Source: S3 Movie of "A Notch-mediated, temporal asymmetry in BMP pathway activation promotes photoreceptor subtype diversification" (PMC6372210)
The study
The authors ask how Notch and BMP signalling, and their timing, influence which photoreceptor subtype pineal cells become. They track cells in living embryos by time-lapse confocal microscopy.

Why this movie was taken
It is a wild-type example from the lineage tracking, for comparison with embryos in which Notch activity is reduced. All nuclei are labelled with Histone2B:RFP (gray) from mRNA injected at the one-cell stage. Green is EGFP from Tg(BMPRE-AAV.Mlp:EGFP)mw29, a reporter of the transcriptional response to BMP. Black dots appear to mark the tracked progenitor and its daughters. Single panel; each frame is one plane selected from a 50 or 60 µm z-stack to follow the cells. Embryos were mounted at 14 hpf; stacks were taken every 8 min for the first 16 h, then every 15 min. No clock or scale bar is visible in the frames supplied; anterior is probably at the top, as in the related figure.

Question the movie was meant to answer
When, relative to a pineal progenitor's division, does the BMP reporter become detectable in the tracked cells, and how does its timing compare between the two sisters?

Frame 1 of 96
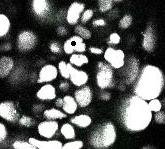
The zebrafish pineal gland forms at the dorsal midline of the forebrain, from progenitors that come at least partly from the neighbouring non-neural ectoderm (PMC7375831). These progenitors divide, and their daughters become photoreceptors or projection neurons. In earlier work on this gland, BMP and Notch regulated that choice (PMC4958332), with Notch acting between neighbouring cells to restrain the projection-neuron programme (PMC2761386). BMP receptors phosphorylate Smad1/5, which enters the nucleus with Smad4 and activates BMP response elements; here these drive EGFP. Because EGFP must be made and must mature, its appearance lags the signal, and its persistence means that a daughter can inherit it from its mother. Following one wild-type lineage should therefore show whether the response becomes detectable before or after division, and whether the sisters match.

The tracked progenitor is still a single marked cell, packed among other nuclei of the presumptive pineal region. Its histone-labelled nucleus is broad and indented, with no clear metaphase plate or separating chromatid sets, so it is probably in interphase, although the saturated label hides chromatin texture. No distinct BMP-reporter signal is visible in or around it. The response is thus absent or below detection, since bright histone signal could mask weak EGFP. The much larger nuclei to one side probably belong to overlying surface cells rather than pineal progenitors.

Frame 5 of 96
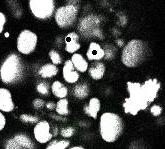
The progenitor divides before its BMP reporter becomes detectable. Its rounded nucleus condenses into a narrow chromatin bar, probably a metaphase plate seen edge-on. One stack later, about 8 minutes, two compact chromatin masses lie on either side of the plate's former position. Anaphase therefore fell within that gap, with the spindle pulling the sister chromatids apart oblique to the presumed anterior-posterior axis. The cell was thus probably already in G2 in the first frame. By now both sister nuclei are broadening, as expected when chromatin decondenses and the nuclear envelope re-forms.

Neither sister shows distinct BMP-reporter signal, and neither did the mother, so they inherited no detectable EGFP. This does not rule out Smad signalling in the mother, because EGFP production and maturation lag it. The sisters look alike so far, which says nothing yet about their fates.

Nearby, a large, probably superficial cell has knobbly, condensed chromatin, suggesting that it too is entering mitosis.

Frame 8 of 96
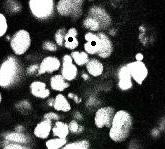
Both sisters have left mitosis and settled into interphase without a detectable BMP response. Over these three stacks, about 24 minutes, their chromatin stays decondensed in lobed nuclei that remain close neighbours, with no distinct EGFP in or around either. Any Smad-driven transcription is either absent or too recent to have produced enough mature EGFP to see above the histone label. A faint haze of reporter signal around a few nuclei farther away, probably posterior, hints that BMP response in the region is uneven, but it is near background.

The large, probably superficial cell does appear to complete mitosis. Its chromatin stays condensed for two stacks, then splits into two unequal-looking masses with ragged arms trailing toward each other, as in anaphase. By the next stack a smooth, lobed nucleus is probably re-forming in one daughter; the other is not identifiable in this plane. Its uneven appearance could reflect a tilted spindle or faulty segregation.

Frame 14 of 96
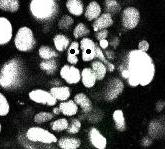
The BMP response becomes visible first in a neighbour, not in the tracked sisters. A nucleus just posterior to the pair carries weak EGFP over the last two stacks, and the nucleus touching it may be faintly positive too. Enough reporter has probably accumulated there to show above the histone label, although a shift in focal plane could also have revealed it. Both sisters remain without distinct EGFP more than 70 minutes after dividing, so if they receive BMP in the same surroundings, they have responded later or more weakly than this neighbour.

The sister nuclei draw closer together while their lobed outlines keep changing, which fits nuclei being moved and squeezed within a crowded, still-rearranging epithelium.

Proliferation continues around them: farther posterior and lateral, a cell's chromatin forms a ragged metaphase plate, then separates into two masses within one stack. The large superficial daughter keeps a rounded, notched nucleus, so it has returned to interphase.

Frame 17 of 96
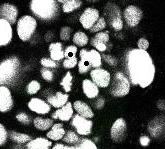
The BMP response is spreading through a mosaic of cells around the tracked sisters, but still not to the sisters themselves. The two touching neighbours just posterior to the pair both carry EGFP, and its persistence over several stacks makes a focal-plane artefact less likely. A more lateral nucleus goes from a faint reporter haze to a distinct signal, through EGFP accumulation, movement into the plane, or both. About 95 minutes or more after dividing, neither sister shows distinct EGFP. Cells this close probably share much of the available ligand, so differences in receptor activity, competence or onset time may explain the mosaic, although weak EGFP could be hidden by the histone label.

Another cell just posterior to the sisters enters mitosis without visible EGFP: its lobed nucleus rounds up, then within one stack condenses into a narrow, ragged chromatin bar, probably a forming metaphase plate. The sister nearer the reporter-positive neighbours now abuts another unmarked nucleus, so their merged outline is crowding, not division.

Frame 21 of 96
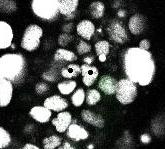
The BMP response has strengthened relative to the histone label in one neighbour, while both tracked sisters remain without distinct EGFP just over two hours after dividing. That posterior-lateral neighbour now shows clear reporter signal, probably from continued EGFP production and maturation, although its histone signal has also dimmed, which unmasks EGFP. The cell beside it stays only weakly positive. The more lateral positive nucleus fades along with its histone signal, so it probably left the plane rather than lost its response. Faint reporter haze at the edge of the nearer sister probably comes from this bright neighbour. The sisters' label has become grainier, so masking is now a weaker explanation for their lack of signal.

The cell just posterior to them completes its division: within one stack its plate gives way to two chromatin masses, which then enlarge into smooth neighbouring nuclei without visible EGFP. The tracked sister nuclei are distinct again from the unmarked nucleus that had crowded one of them, consistent with ongoing cell movement.

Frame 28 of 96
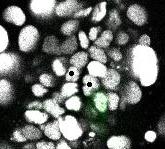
The BMP response intensifies in the neighbour touching the posterior sister, while both tracked sisters remain without distinct EGFP just over three hours after dividing. The neighbour's reporter signal now fills its nucleus and extends into the surrounding cytoplasm, as expected for untargeted EGFP that continues to accumulate. Its histone signal also rises early in the interval, so better focus probably contributes to the brightening. The second posterior neighbour turns clearly positive, then largely drops out of view, probably by leaving the plane. Weak reporter also appears in a few cells across the midline region, so the response is not confined to this local pair.

The sister beside the bright cell has reporter haze only along their contact, which probably belongs to that neighbour. The sister nuclei have shifted apart obliquely as unmarked nuclei crowd around them.

Anterior to them, another cell without visible EGFP forms a ragged metaphase plate, then probably divides into two small, compact nuclei.

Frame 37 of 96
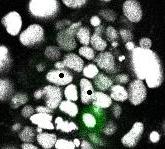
The BMP response now covers a small cluster of posterior neighbours and a new cell beside the posterior sister, yet neither tracked sister shows distinct EGFP about 4 h 20 min after dividing. Up to three positive nuclei share the posterior cluster before some leave the plane. EGFP around the remaining bright nucleus has intensified, consistent with continued synthesis and maturation, though focus may contribute. The cell lateral to the posterior sister becomes weakly positive and stays so over several stacks, so BMP-responsive cells now lie on two sides of it.

As the positive cluster shifts posteriorly, the haze along that sister's edge largely disappears, supporting its origin in the neighbour. The sisters separate further and elongate differently, one along the presumed anterior-posterior axis and the other across it, probably reflecting local packing rather than fate.

Among the EGFP-negative cells, a large posterior nucleus becomes knobbly, then condenses into a ragged chromatin bar, probably approaching metaphase.

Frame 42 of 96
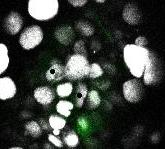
The first hint of a difference between the sisters appears about five hours after their mother divided. The anterior sister carries a faint reporter tint in and around its nucleus in the last stack, possibly foreshadowed over the previous two, while the posterior sister remains without distinct EGFP. This may be the start of a BMP response, but the signal is close to background, and the anterior sister's dimming histone label would itself unmask weak EGFP. The posterior sister's label dims too, without revealing a similar tint.

The unmarked cell abutting the posterior sister gradually becomes clearly positive. That sister therefore lags despite having responding neighbours, which argues against simple lack of nearby BMP, although its competence or Notch state cannot be read here. In the bright posterior neighbour, EGFP now outshines fading histone label, partly because the plane has changed.

The cell with the ragged posterior chromatin bar probably divides. Within one stack the bar gives way to a smooth mass on one side and a small, cleft mass on the other, and the smaller one swells into a smooth nucleus over the next two stacks, as a re-forming daughter nucleus would. Neither mass carries visible EGFP, though saturated histone label could hide a weak signal.

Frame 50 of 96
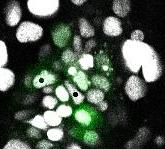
The sisters have now diverged: the anterior sister mounts a clear BMP response, while the posterior one still shows no distinct EGFP about six hours after their mother divided. The anterior sister's tint persists, becomes unmistakable by about 5.5 hours and then strengthens through its nucleus. Its histone label brightens at the same time, so unmasking by a fading label cannot explain the rise, although better focus may contribute. This supports reading the earlier faint tint as the onset of its response.

The posterior sister stays in good focus without matching EGFP, although it is squeezed into a slender, oblique wedge between responding cells. Similar local BMP might therefore be read differently by the two sisters; unequal Notch activity is one possible cause, but it is not measured here.

More cells anterior and lateral to the pair also become positive, and the bright posterior neighbour keeps strong EGFP in nucleus and cytoplasm. Small, compact bright bodies beside some positive cells could be fragments of dying cells.

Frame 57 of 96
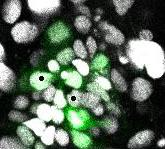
The sisters' difference in BMP response now looks stable: the anterior one keeps its reporter, while the posterior one still shows no distinct EGFP about seven hours after their mother divided. EGFP fills the anterior sister's nucleus and shows more clearly around it, probably in cytoplasm, consistent with continued accumulation. The posterior sister's nucleus changes from a slender wedge to a rounded shape and stays gray, with only slight tint at its border with the bright neighbour, so its earlier squeezed shape does not explain the lack of signal. Its mark doubles for one stack, but no second nucleus follows, so I see no division.

That strongly positive neighbour spreads EGFP through an elongated cytoplasm that tapers laterally over the last stacks. This may be a growing process, although overlap with a second positive cell, or a plane shift, could produce it. Cells posterior and anterior-lateral to the pair also brighten, so the response keeps building around a sister that still lags.

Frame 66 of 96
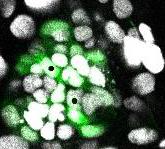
The BMP response builds up across the gland, and the posterior sister now probably begins to join it about eight hours after its mother divided. The anterior sister keeps EGFP in its nucleus, and stronger signal now lies beside it on the side facing the gland's interior. This is probably its own cytoplasm, though cells are packed too tightly to draw its border. Reporter also fills more of the space between anterior nuclei, as expected when untargeted EGFP accumulates in many responding cells, though focus may add to this.

The posterior sister still looks mostly gray through repeated shape changes, but its faint tint creeps upward. It is strongest where the nucleus touches the bright neighbour, yet the half facing away from that neighbour also gains signal, from about 5% to about 10% of its brightness, while several gray nuclei in the gland stay near 2%. Glow from adjoining cytoplasm therefore explains only part of it. The last stack matches the level at which the anterior sister first looked clearly positive, at about 5.5 hours, so this is a tentative onset.

The bright neighbour's taper now leads to a separate elongated, reporter-positive cell, so overlap probably explains at least part of what I suggested was a growing process.

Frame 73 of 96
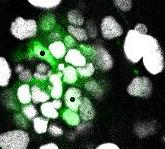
The posterior sister now mounts its own BMP response, which spreads through its nucleus by about nine hours after its mother divided. Its tint persists in successive stacks and extends into the half facing away from the bright neighbour, where it grows to roughly 15-20% of the brightness, while some gray nuclei elsewhere in the gland stay near background. This strengthens my tentative onset at about eight hours. Measured at equal strength, the posterior sister trails the anterior one by roughly three hours, so the sisters differ in timing rather than in whether they respond at all. A positive neighbour still overlaps its posterior end and may add some signal there.

The anterior sister stays ahead in the last stack: EGFP now outshines its fading histone label and fills an elongated cell tapering toward the gland's interior. This supports my reading of the adjacent signal as its cytoplasm. In the pineal organ of another fish, salmon, photoreceptors extend outer segments into the lumen (PMC13243063), so it may be polarising, although the plane has also shifted.

The elongated positive cell moves in and rounds up beside the posterior sister, supporting overlap rather than a growing process.

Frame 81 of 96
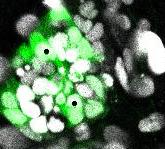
The posterior sister sustains its BMP response about ten hours after its mother divided. EGFP persists throughout its nucleus in successive stacks, varying with the plane rather than clearly rising, so the response was already established at the start of this interval. The positive neighbour still presses against its posterior end, so some signal there may be shared. Both sisters therefore respond after division, the posterior one roughly three hours later.

The anterior sister remains positive, its nucleus rounder and its histone label stronger as the plane changes. Its bright taper toward the gland's interior persists for most of the interval, which supports an apical extension, though membranes are not labelled.

Reporter-positive cells now form a sharper-edged domain, including elongated cells along its border, against largely EGFP-negative nuclei outside. Abrupt plane changes reveal some of these cells, but their number suggests widespread response within the gland. A gray nucleus beside the posterior sister shows no distinct EGFP, so the response may still be uneven.

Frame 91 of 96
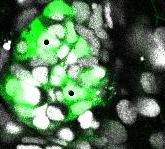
Both sisters now sustain a BMP response about 11.5 hours after their mother divided, and the gap between them has narrowed. The posterior sister keeps EGFP in its nucleus and gains a clearer surrounding rim, probably cytoplasm filling as EGFP accumulates. The positive neighbour that overlapped its posterior end separates into a distinct elongated nucleus, yet the sister stays positive, so its signal is largely its own. Saturated labels prevent a firm comparison of levels, but the later onset clearly did not prevent a response.

Strong reporter persists and broadens beside the anterior sister. This signal lies along the border of the positive domain, so my reading of an apical taper toward the gland's interior is doubtful; neighbouring cytoplasm may contribute.

The gray nucleus next to the posterior sister shows no distinct EGFP through most of the interval, amid bright neighbours. The response therefore remains uneven, possibly reflecting different competence or fate. Neither sister divides.

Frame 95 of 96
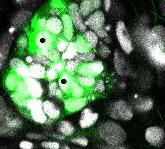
Both sisters hold their BMP response about 12 hours after their mother divided, with little new change. The anterior sister keeps EGFP in a rounded nucleus, with stronger reporter beside it along the border of the positive domain. The posterior sister's nucleus shifts toward the gland's interior and stays positive, but another EGFP-positive nucleus emerges against its posterior-lateral side. I see no chromatin condensation, so this is probably a neighbour coming into the plane rather than a division; overlap again blurs how much signal belongs to the sister.

The response remains mosaic: flattened gray nuclei between the sisters, and a nucleus posterior to them with dark surroundings, show little or no EGFP. These cells may have different fates or competence, but no fate marker tests this.

In this wild-type lineage, the reporter thus becomes detectable only after division: faintly at about five hours and clearly by 5.5 in one sister, and at a matching level only at about eight hours in the other. Unequal Notch activity could explain the delay, though EGFP lag leaves the true onset of signalling earlier and unknown.

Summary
In the developing pineal gland, BMP receptors activate Smads. These enter the nucleus and switch on target genes, here including an EGFP reporter that lags signalling while the protein accumulates and matures. The tracked progenitor shows no distinct EGFP before it divides in frames 3–4, about half an hour into the movie (times assume 8-minute intervals throughout). Its daughters return to interphase, also without detectable EGFP, while posterior neighbours become positive from about frames 13–17. As the response spreads cell by cell, unmarked nuclei come to lie between the sisters.

The anterior sister gains a faint tint about five hours after division (frame 42) and is clearly positive by about 5.5 (frames 45–46). The posterior sister stays nearly gray beside responding cells, with a weak tint that rises slowly, reaches the same level at about eight hours (frame 66) and fills its nucleus by about nine (frames 71–73). Both remain positive at about 12 hours (frame 95), within a broad reporter-positive domain that still contains gray nuclei. Neither sister visibly divides again.

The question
The movie answers this partly: the order is clear, the exact onsets are not. The reporter becomes detectable only after division: frame 1 shows no distinct EGFP in the progenitor, and frame 17 none in either sister. The anterior sister leads, with a faint signal at frame 42 and a clear one by frame 46. The posterior sister matches that clear level at about frame 66, roughly three hours later, and its signal lasts. Both are positive in frame 95.

EGFP lag, saturated histone label, plane changes and overlapping neighbours blur both onsets, so BMP signalling itself could begin earlier, even before division. In the paper's Notch-reduced movie the marked progenitor and both new daughters already carry reporter, but that gland is partly positive from the start, so the movies may not be stage-matched. One lineage, without Notch or fate markers, cannot establish cause or typical timing.

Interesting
1. The sister nuclei separate, with other nuclei between them by frame 42, before their reporter levels clearly diverge. If Notch delays one sister, its signalling partner may be another neighbour, or sister contact may act early. The nuclear separation is clear; loss of cell contact is unknown. Membrane labelling with a live Notch reporter would test this.

2. The posterior sister lags for hours beside strongly positive cells (frames 42–65). This suggests that cells differ in competence, or in BMP exposure at very short range. I am fairly confident of the lag, less so of its cause. A live Smad sensor, or phospho-Smad1/5 staining of tracked cells, would separate late signalling from slow reporter output.

3. Gray nuclei persist inside the positive domain at frame 95. They could be future projection neurons, other cell types or late responders. The mosaic is clear, though saturated histone label may hide weak EGFP in some cells. Longer tracking followed by photoreceptor and projection-neuron markers would distinguish these.

